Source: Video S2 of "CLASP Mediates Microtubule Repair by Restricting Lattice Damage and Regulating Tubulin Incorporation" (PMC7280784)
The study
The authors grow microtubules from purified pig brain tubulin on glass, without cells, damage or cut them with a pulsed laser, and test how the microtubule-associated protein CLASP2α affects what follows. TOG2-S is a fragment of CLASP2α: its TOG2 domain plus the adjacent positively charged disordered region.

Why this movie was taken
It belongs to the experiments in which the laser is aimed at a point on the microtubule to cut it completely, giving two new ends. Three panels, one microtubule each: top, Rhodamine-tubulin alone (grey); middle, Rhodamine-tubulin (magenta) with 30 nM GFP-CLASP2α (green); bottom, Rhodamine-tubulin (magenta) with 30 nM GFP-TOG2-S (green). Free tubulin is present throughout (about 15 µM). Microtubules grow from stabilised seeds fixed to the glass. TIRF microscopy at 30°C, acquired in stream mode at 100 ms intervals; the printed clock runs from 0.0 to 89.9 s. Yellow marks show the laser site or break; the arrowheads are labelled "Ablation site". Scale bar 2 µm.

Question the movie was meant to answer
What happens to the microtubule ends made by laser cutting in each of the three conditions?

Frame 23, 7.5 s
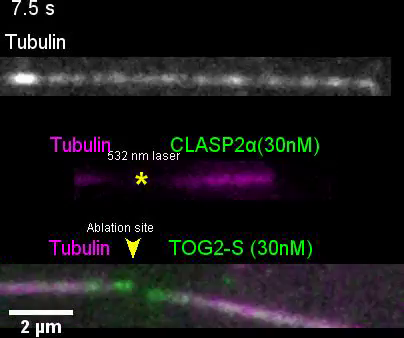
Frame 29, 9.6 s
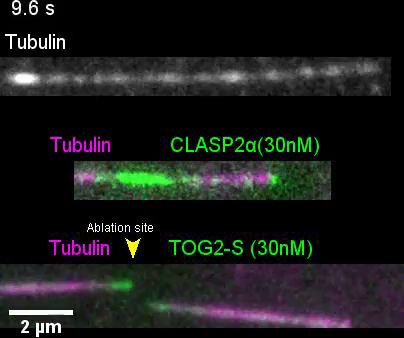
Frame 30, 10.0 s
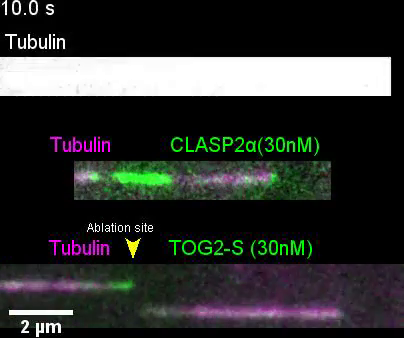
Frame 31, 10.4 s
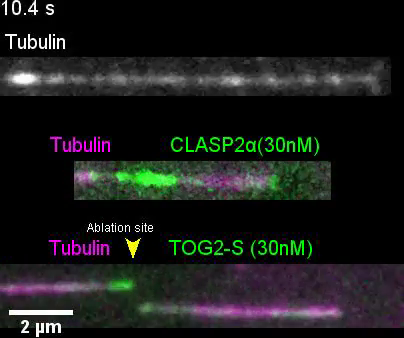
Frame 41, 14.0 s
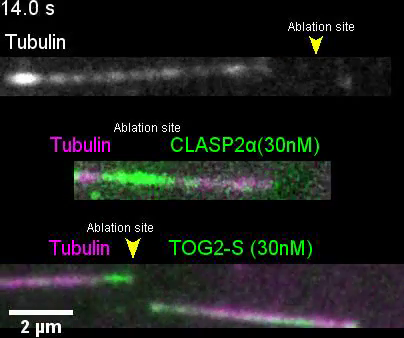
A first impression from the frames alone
CLASP2α and TOG2-S keep marking the old damaged lattice after the end has grown past it. Seen: TOG2-S lines the rhodamine-poor stretch behind the cut from 7.5 s and is still densest there at 89.9 s, although about 1.2 µm of rhodamine-positive lattice has formed beyond it. CLASP2α also stays dense beside its mark while the newer lattice beyond is mostly bare apart from a tip spot. Known: CLASPs are usually described as acting at growing tips or pre-catastrophe ends. Inference: both proteins may read a lasting lattice defect rather than the end, giving the cut a molecular memory that could act as a later rescue site. Bleached rhodamine exaggerates the contrast in the merge.

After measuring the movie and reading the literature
CLASP stays on laser-hit lattice during end regrowth
In one cut microtubule each, CLASP2α and its TOG2-S fragment stay on the laser-irradiated stretch behind the cut for about 80 seconds while the end regrows about one micrometre past it; the source paper's kymographs already show this, and nothing here tests whether the mark acts as a memory or a rescue site.

With CLASP2α or its TOG2-S fragment present, the seed-side stub of a cut microtubule does not shrink away as with tubulin alone. The first reader saw both proteins stay on the stretch behind the cut after the end had grown on. What this movie cannot test comes first: neither end shrinks back to the marked stretch, so memory or rescue is seen in 0 events; there is one microtubule per protein and no structural readout.

The observation itself holds in 2 of 2 stubs, measured in GFP alone. For CLASP2α the stretch is about 2.5 times brighter than older lattice and 2.6 times brighter than new lattice late in the movie, limited by saturation. For TOG2-S it is modest: 1.5 times older lattice and 1.2 to 1.5 times new lattice, after losing more than half of its first gain. The coat stays put while the tip moves on, by about 0.8 µm in CLASP2α and 1.1 µm in TOG2-S. New CLASP2α lattice is at the ordinary level, not bare.

Several measurements speak against a clean defect reading. A CLASP2α patch was beside the site before the laser, and TOG2-S was patchy before the cut. TOG2-S gain initially scaled with bleach depth, and the other new end, on the distal fragment, gave a mixed result. The paper's assay without free tubulin shows no visible coat at irradiated ends. In favour, equally bleached lattice without a coat exists next to the CLASP2α coat and at the edge of the TOG2-S coat, and in Video S1 both proteins stay raised at irradiated sites that never became ends, 2 of 2. Binding to damaged lattice is therefore the best account; what feature is read is inferred.

The paper already shows the core. It says both proteins autonomously recognise damage, and Fig. 1J and Fig. S2A display the stationary streak in these same microtubules. Its averages for repaired, unsevered sites (n=21 and 20) decline, and for CLASP2α are marked as not different from before damage, which argues against a strong lasting mark. CSPP1 behaves similarly at laser damage. What remains is a measurement of a displayed streak at n=1 per protein: real, but of low interest.

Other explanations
1. Merge contrast from bleached rhodamine. Against: GFP alone shows the coat in 2 of 2 stubs. 3%.
2. GFP dequenching after rhodamine bleaching (FRET). For: TOG2-S gain scaled with bleach depth early. Against: about 3% labelled tubulin (0.5 of 15 µM); equally bleached, uncoated lattice in CLASP2α and at the TOG2-S coat edge; no coat in Fig. S2F. The deepest-bleached TOG2-S stretch has no matched control. 5%.
3. Photochemically altered tubulin rather than missing subunits. For: only irradiated lattice is marked, and laser dose and bleaching go together. Against: Fig. S2F, one example of strong whole-lattice CLASP2α coating. 12%.
4. Newly inserted GTP-tubulin inside the damaged stretch. For: coat with free tubulin, none visible without it. Against: red stays low there and the new lattice beyond is uncoated. This is a variant of the favoured account, not excluded.
5. Pre-existing patchiness. For: CLASP2α patch overlapping the coat's seed-side edge; TOG2-S range 39-68 before the cut. Against: the stretch itself rose in both. 10% as the main cause.

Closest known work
Nearest: PMC7280784 (source, opened). Same microtubules, streak displayed, damage recognition claimed; it stresses decline. Left as new: only the measured contrast and the stationary coat against the moving tip, n=1 per protein.
PMC9948759 (opened at passages): CSPP1 accumulates at 532 nm laser damage and stabilises severed ends in the same assay; different, luminal protein; no coat left behind a regrown end in the passages read.
PMC6035287 (opened at passages): TOG2-S accumulates at growing ends, behind the outermost tip, and raises rescues; no damage mark in the passages read.
PMC13345139 (opened at passages): CLASP2γ promotes repair of kinesin damage through tubulin incorporation; no residence at old damage in the passages read.
PMC8798045 (opened at passages): SSNA1 is enriched at damage sites; different protein.
PMC13229199 (not opened, abstract only): repaired spastin damage recruits EB1 and promotes rescues.

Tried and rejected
Merge contrast alone (rejected); coat travelling with the tip (rejected); bleaching alone (disfavoured by matched stretches, complete for CLASP2α, edge only for TOG2-S); repeated frames (none). Distal-fragment rows for frames 191-240 were discarded because the tracker had moved to the stub. Video S1 profiles before about 41 s are contaminated by arrowheads and not used. CLASP2α decay rate was not estimated because of saturation. My earlier value of about 1.2 µm of CLASP2α regrowth was too high; the tracked tip gives 0.8 µm.

